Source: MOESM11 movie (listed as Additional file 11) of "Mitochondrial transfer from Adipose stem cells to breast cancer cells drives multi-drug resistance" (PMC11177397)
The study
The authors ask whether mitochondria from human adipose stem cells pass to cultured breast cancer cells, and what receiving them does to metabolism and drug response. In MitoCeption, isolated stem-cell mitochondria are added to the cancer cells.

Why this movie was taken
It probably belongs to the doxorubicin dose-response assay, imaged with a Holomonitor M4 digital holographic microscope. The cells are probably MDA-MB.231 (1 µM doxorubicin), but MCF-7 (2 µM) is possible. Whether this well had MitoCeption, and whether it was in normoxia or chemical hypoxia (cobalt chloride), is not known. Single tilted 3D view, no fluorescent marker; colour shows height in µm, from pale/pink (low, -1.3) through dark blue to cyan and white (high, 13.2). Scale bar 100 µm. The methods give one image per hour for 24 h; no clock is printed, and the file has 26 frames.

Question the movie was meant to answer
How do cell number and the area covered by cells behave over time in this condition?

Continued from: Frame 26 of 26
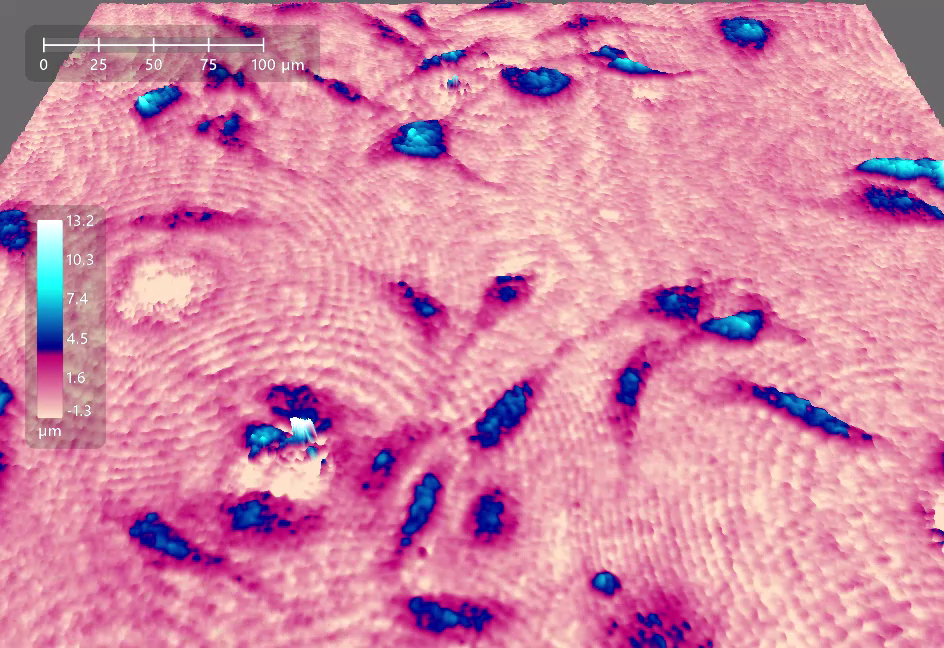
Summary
These cancer cells hold the substrate through adhesions, push it with actin-rich protrusions and contract with actomyosin. Shifting that balance makes each cell flatter and broader or taller and narrower. Times assume hourly frames.

Over 0–3 h, cells rounded and respread without clear division. A right-edge cell stayed at the 13 µm limit from about 2 to 6 h, became a waisted body at 7 h and two bodies by 8–9 h: probably a division after delayed mitosis. Over 4–9 h, lower-cluster cells joined into a mass reaching the 13 µm limit; by 11 h they had separated. One domed and respread by about 13 h. Further pairings and separations followed at 14–19 h.

A lower-border cell rounded within a frame, stayed domed from about 18 to 21 h, then flattened by 22 h, with a separate small body beside it from 23 h. This could be unequal division, slippage with fragment shedding or another cell entering. At 25 h, cells still crawled, and no death was clear. Sustained motility implies continuing ATP supply.

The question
Cell number changes little. Separate outlines outside the overlays go from about 29 to 35, and those clear of the borders from about 22 to 25. Border traffic, touching cells and one or two possible divisions can account for this, so there is neither collapse nor doubling.

Covered area does rise, from about 6% to 10% of the ground. A step near frame 4 is probably partly a height-baseline shift, because several isolated cells gained apparent volume together; from frame 5 onward area still climbs from 7.5% to 10%. Most of this comes from individual cells: two well-isolated ones in the upper part widened by about one-third and two-thirds after frame 5 while their peaks fell. Summed volume rose only about a tenth, so spreading and flattening explain more than growth. Thin margins keep the absolute areas uncertain.

Broader cells with few divisions fit cell-cycle arrest, as doxorubicin causes in MDA-MB-231 (PMC7215480), but continued adhesion after plating could also contribute. In a companion field of unstated condition, cells rounded for one frame and two daughters followed, so hourly images can catch divisions. Neither doxorubicin nor donated mitochondria can be identified as the cause without a matched untreated well.

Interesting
First, rounding for hours had different outcomes: one right-edge cell probably divided, one lower-cluster cell respread alone, and one lower-border cell flattened beside a small body. This could be mitotic delay with occasional slippage, or plain contraction. I am confident of the reversibility in the lower cluster, fairly confident of the right-edge division, and unsure of mitosis elsewhere. Imaging every five minutes with labelled histone and a cell-cycle reporter would separate these.

Second, cells repeatedly joined and parted, sometimes through fine strands. This could reflect contact inhibition of locomotion, or bridges that carry material. I am fairly sure contacts were temporary; any transfer is a guess. Membrane and mitochondrial labels in separate cell populations, plus tracking of headings after contact, would test it.

Third, the small body, separate from about frame 24, stayed compact at roughly 10 µm across and moved clear of its neighbour. It could be a shed fragment, an unequal daughter or a small entering cell. I am unsure. Labelling DNA and membrane, with a wider field, would show whether it has a nucleus and where it came from; annexin V would test for apoptosis.

